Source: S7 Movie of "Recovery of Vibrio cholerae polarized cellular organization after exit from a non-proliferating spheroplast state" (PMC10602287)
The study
The authors use live fluorescence video-microscopy to follow how V. cholerae, normally a curved rod, changes shape and internal organization in response to the sugar L-arabinose (L-Ara) and after the sugar is removed.

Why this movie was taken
It covers the L-Ara exposure phase, as a companion to the movies filmed after removal. Cells are derivatives of strain N16961 (exact strain not given for this movie) in M9 minimal medium with 0.2% L-Ara at 30°C. Red is mCherry carrying an export signal, which diffuses in the periplasm, the compartment between the inner and outer membranes. Layout, judged from the frames: two rows, apparently two different cells; left, bright-field (cells look bright on grey); right, red periplasm signal. Bright-field images in this study are reconstructed from a focus stack; fluorescence is a single plane. One frame every 5 min, 41 frames, so about 200 min; no printed clock or scale bar, and time since L-Ara addition is not stated.

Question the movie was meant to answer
What happens to cell outline and to the periplasm's distribution while cells are exposed to L-Ara?

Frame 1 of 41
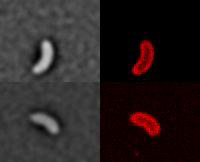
Each of these two *Vibrio cholerae* cells is enclosed by an inner membrane, a thin peptidoglycan wall and an outer membrane. The periplasm, which holds the wall, lies between the two membranes. Turgor pushes outward and the cross-linked wall resists it, so the cell's shape depends on where new wall is inserted and old wall is cut. In other work, MreB-guided synthesis keeps the rod's width constant, while the periplasmic filament protein CrvA slows wall growth on one flank and so bends the cell. The exported mCherry diffuses through the periplasm and reports that compartment's shape and continuity. The experiment asks whether L-arabinose disturbs this balance, and whether the periplasm stays a thin, even shell if the outline changes.

For now both cells keep the normal vibrio form, each a smoothly curved rod of nearly uniform width with rounded poles and no clear division constriction. In the upper cell, mCherry lines the whole periphery around a dimmer cytoplasm, as expected for a thin, continuous periplasm with the inner membrane held close to the outer. The lower cell's rim is less distinct, probably because of focus or noise in the single plane. Neither cell shows an enlarged periplasmic pocket, so any L-arabinose exposure so far has not visibly altered the envelope.

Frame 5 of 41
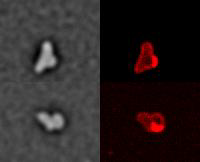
Both cells abruptly lose rod shape, probably because the wall yields at one site and turgor pushes the envelope out. The lower cell stays a vibrio until about 10 min and is deformed by 15; the upper holds until 15 min, then bulges by 20, from its convex flank. A shape change within one 5-min interval looks more like mechanical failure than gradual misdirected wall growth.

The periplasm is reorganized too. mCherry fills a bright cap on the upper cell's bulge and a pool in the lower cell that broadens by 20 min beside a dark, rounded area, probably cytoplasm. The inner membrane has therefore probably pulled away from the outer there. Dimming elsewhere suggests mCherry drained into the pocket through a still-continuous periplasm. Its retention argues against outer-membrane rupture. The delay and the outward bulging argue against simple plasmolysis, since 0.2% L-arabinose adds only about 13 mM. How the sugar weakens the wall is not shown.

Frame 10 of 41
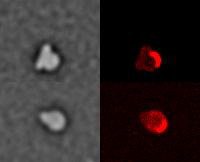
Both cells are converting from locally bulged rods toward spheres, probably because contents and envelope from the old rod arms are being drawn into a bulge that the wall no longer confines. Most of this happens by 25 min: the upper cell's bulge swells as its arms shorten, and the lower cell absorbs one old end into a teardrop. Change then slows through 45 min. The remaining old ends persist as blunt points, two on the upper cell and one on the lower. When antibiotics block wall synthesis in V. cholerae, the bleb likewise lacks wall label, the rest of the rod keeps it for a time, and the poles are absorbed last (PMC4401780), so these points are probably remnants of old wall.

The periplasmic pocket spreads into a crescent. In the upper cell, more than half of it lies outside the dense bright-field body, which therefore mostly shows the cytoplasm. mCherry dims in the arms, which supports drainage into the pocket. The crescent also swings about 25° around the body toward one old end between 25 and 45 min, although the other old end stays put, so the membranes are probably separating at one edge and closing at the other. The lower cell's body stays hazier and its pocket shows no steady drift. Neither cell lyses.

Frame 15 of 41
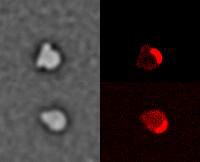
Both cells enter a slow phase between 45 and 70 min, in which they hold their form but their dense bodies still swell slightly, by about 3-4% in projected area. The upper cell's body fills out around its two blunt old ends, and the lower cell keeps its teardrop form. Neither visibly elongates, constricts or lyses, so the envelope probably has a new mechanical balance that still lets the cytoplasm expand.

The upper cell's periplasmic pocket keeps nearly the same depth and size, but swings a further 10° or so toward one old end, so the separated membranes are still rearranging slowly. The lower cell's pocket keeps its place and now stands out from the hazy body, with a concave inner edge that suggests a rounded cytoplasm facing it. Free mCherry should even out within minutes if the periplasm is continuous, so the lasting contrast probably reflects a deeper compartment on one side rather than more concentrated protein. mCherry over the rest of the upper cell falls by about a fifth, while the lower cell's body does not dim. A bleaching rate shared by both cells therefore does not explain it; thinning or drainage of the upper cell's remaining periplasm is more likely.

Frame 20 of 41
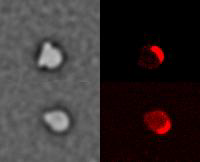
Both cells hold their new form from 70 to 95 min, with slow further swelling of about 3-5% in projected area. The upper cell's body fills out between its two old ends, which still project, and the lower cell's single point becomes a little blunter. Neither cell visibly regrows a rod, divides or lyses. The wall is therefore probably still too weak or too disorganized to restore a rod, yet the envelope holds the cell together.

The lower cell's periplasmic pocket keeps its place, while the upper cell's continues its slow swing, by about 6°, toward one old end. The membrane separation therefore persists but is not anchored to one patch of envelope in the upper cell. There, the boundary between mCherry and the dark cytoplasm straightens from concave to nearly flat, perhaps because the inner membrane is relaxing or the cytoplasm is shifting, though a change in the focal plane could do the same. mCherry over the rest of this cell falls by about 40%, but by only about 5% over the lower cell's body. If both cells bleach alike, most of the upper cell's loss is not bleaching. Its remaining periplasm is probably thinning as mCherry moves to the pocket, where saturation would hide the gain.

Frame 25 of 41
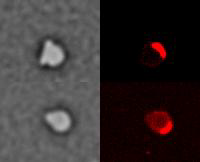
Both cells keep the same overall form from 95 to 120 min, the upper with its two projecting old ends and the lower with its single blunt point. The upper cell's dense body swells by about 5% in projected area; the lower's hardly changes. Without visible elongation, constriction or lysis, any wall synthesis under way is not rebuilding a rod, and the old ends still resist being absorbed.

The periplasm stays strongly one-sided. In the upper cell, the mCherry pocket now visibly grows, by roughly 7% in area and slightly in depth, and swings about 9° further toward one old end. Its inner edge is flat to slightly concave, so the earlier straightening has not progressed. In the lower cell, the pocket stays in place and looks a little more compact, and by 120 min a darker centre inside a faint rim emerges from the haze. This fits a rounded cytoplasm surrounded by thin periplasm, though a small focus change could also reveal it. The upper cell's rim fades further as its pocket grows, a pairing that favours drainage or new export into the pocket over bleaching alone.

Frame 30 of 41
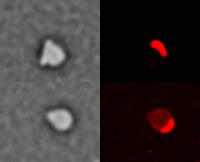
The upper cell's cytoplasm is reshaped under its growing periplasmic pocket between 120 and 145 min. The flank of the dense bright-field body straightens and meets the rest at a blunt corner, but about three-quarters of the pocket lies beyond that flank and its outer edge remains an arc. The straightened edge is therefore probably the inner membrane and cytoplasm being pushed aside, while the outer membrane stays domed. In antibiotic-made V. cholerae spheres, a condensed periplasm likewise pushes the cytoplasm aside beneath a mostly circular outer membrane (PMC4401780). The pocket grows by about 10% in area, deepens, and swings about 9° further toward one old end, while both old ends stay in place.

The lower cell keeps its teardrop form and fixed one-sided pocket. Its slightly darker centre persists, which supports a rounded cytoplasm over a passing focus effect. mCherry outside the pocket is now barely detectable in the upper cell, but has fallen only about a tenth in the lower. Bleaching may contribute, but the upper cell's growing pocket again suggests thinning of the periplasm elsewhere. Neither cell elongates, divides or lyses.

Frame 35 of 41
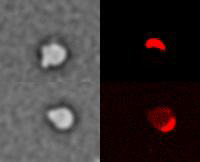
The upper cell's periplasmic pocket swings quickly onto one old end, probably because the inner membrane detaches near that end and seals back against the flank. From 145 to 155 min it moves only about 6°, in line with its slow drift so far; between 155 and 165 min it moves more than 20°, then slows again. By 160 min the old end is shortening in bright-field, and by 170 it is a blunt corner beside a rounder body. Meanwhile mCherry retreats from the flank and spreads over the shrinking end as a cap, with a concave inner edge facing the rounded cytoplasm. Periplasmic fluid has probably moved into space the cytoplasm vacated, so a slow drift may have ended in sudden release of the cytoplasm from this pole. The other old end keeps its place, which argues against simple rotation of the whole cell.

The pocket also grows by about a tenth in area and now lies about four-fifths outside the dense body, so the shortening old end in bright-field is probably cytoplasm withdrawing beneath a still-domed outer membrane.

The lower cell keeps its teardrop form and its pocket stays in place, and neither cell regrows a rod or lyses.

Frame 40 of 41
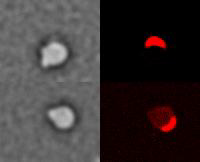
The upper cell's periplasmic pocket finishes moving and settles as a cap, probably because membrane tension and pressure round both the cytoplasm and the pocket pressed against it. mCherry still trails along the old flank at 175 min, but by 180-185 min that tail has withdrawn. What remains is a nearly symmetrical crescent, domed outward and concave toward the cytoplasm, which keeps its position to 195 min while its area grows by about a tenth. The nearby old end, already a blunt corner, is absorbed a little further into the rounding body, while the other still projects. This old end may retain stiffer wall, though the movie cannot test that.

Both cells are also swelling faster than before: each dense body gains about 7-8% in projected area between 170 and 195 min without elongating. The cytoplasm is therefore probably still growing and adding membrane, although water uptake could also enlarge it. The lower cell keeps its teardrop form, and its pocket stays on the same side. Both cells have thus stayed intact for about three hours as rounded cells with one-sided periplasm, without regrowing a rod, dividing or visibly lysing. Expansion suggests active metabolism, but only recovery after sugar removal would show viability.

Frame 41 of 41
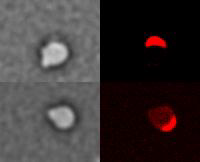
Neither cell visibly changes between 195 and 200 min, so both end the movie with the same form. The upper cell keeps one projecting old end, one blunt corner and its mCherry cap. The cap's inner edge looks slightly flatter, but by no more than it has varied between neighbouring frames. The lower cell keeps its teardrop form and one-sided pocket; its centre is at most slightly darker than its rim.

Over the whole movie, the outline fails quickly and then rounds slowly, while the periplasm changes from a thin shell to a deep pocket on one side. The cells are not inert after that: from 45 to 200 min their dense bodies enlarge by about 20-30% in projected area, so the envelope must expand as well as reshape. The outer membrane probably stays sealed, because the pocket retains mCherry, and the upper cell's pocket, which drifts and then jumps to an old end, shows that the separated membranes keep rearranging. Wall weakening remains the likeliest cause, but without a wall label or an untreated control this movie cannot show how L-arabinose produces it.

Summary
*Vibrio cholerae* resists turgor with a thin peptidoglycan wall in the periplasm, so its curved-rod shape depends on balanced wall synthesis and cutting. At 0 min both cells are vibrios, and mCherry outlines a thin periplasm, most clearly in the upper cell. Rod shape fails abruptly, by 15 min in the lower cell and 20 min in the upper, probably because the wall yields locally. By 25 min most of the rod has been drawn into a rounded body. Slower rounding follows, leaving blunt old ends, while the dense bodies swell by about 20-30% in projected area from 45 to 200 min.

The periplasm meanwhile becomes a deep, one-sided pocket, probably where the inner membrane and cytoplasm have pulled away from the outer membrane. The lower cell's pocket stays in place to 200 min. The upper cell's drifts around the body from about 25 min, jumps onto a shrinking old end between 155 and 165 min, then settles as a cap; it grows by about half in area after 45 min while mCherry elsewhere in that cell nearly disappears. Neither cell regrows a rod, divides or visibly lyses.

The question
Both cells lose the curved-rod outline and become rounded but not perfectly spherical, while the periplasm changes from a thin shell to an enlarged pocket on one side. The movie answers this clearly for these two cells: compare frame 1 with frame 10 for the conversion, frames 10 to 30 for the persistent, slowly drifting pocket, and frames 35 and 41 for the upper cell's cap. Bright-field alone misleads, because it mostly shows the dense cytoplasm and leaves out much of the pocket.

It answers only partly for the population and for cause. There is no untreated control, wall label or inner-membrane marker, and the time since sugar addition is unknown. Antibiotics that block wall synthesis give V. cholerae the same sequence of wall-free bleb, lingering poles and condensed periplasm (PMC4401780), and a cell in the study's cefsulodin movie also bulges from one flank, so local wall failure is well supported by analogy. Saturated pockets and possible bleaching prevent measurement of how much mCherry moved.

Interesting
1. Old ends resist rounding. One projects in each cell at 200 min; the lower cell's other end is absorbed by 25 min and the upper cell's other end only late. Polar wall may be stiffer or less readily cut. I am confident of the persistence, but not of the cause. Pulse-labelling wall with fluorescent D-amino acids before exposure would test whether old wall remains there.

2. The upper cell's pocket migrates. It turns through roughly 95° between 25 and 200 min, slowly and then in one jump as an old end shortens in bright-field, while the other old end stays put. The membranes may separate and re-appose at new sites. I am fairly sure of the shift, but a partial roll could contribute. Three-dimensional imaging with inner- and outer-membrane markers would decide; photobleaching the pocket would test its continuity with the remaining periplasm.

3. The cells enlarge but do not divide in 200 min. Division probably fails while growth continues, perhaps because a rounded, wall-poor cell cannot build a septum. I am sure no division is visible and that the projected bodies grow, but water uptake or flattening could contribute. In a companion movie filmed after exposure, a sphere with the same one-sided pocket regrows into branched rods, so this state can be survivable. Dry-mass measurement, FtsZ imaging and a sugar-free control would separate growth from swelling.

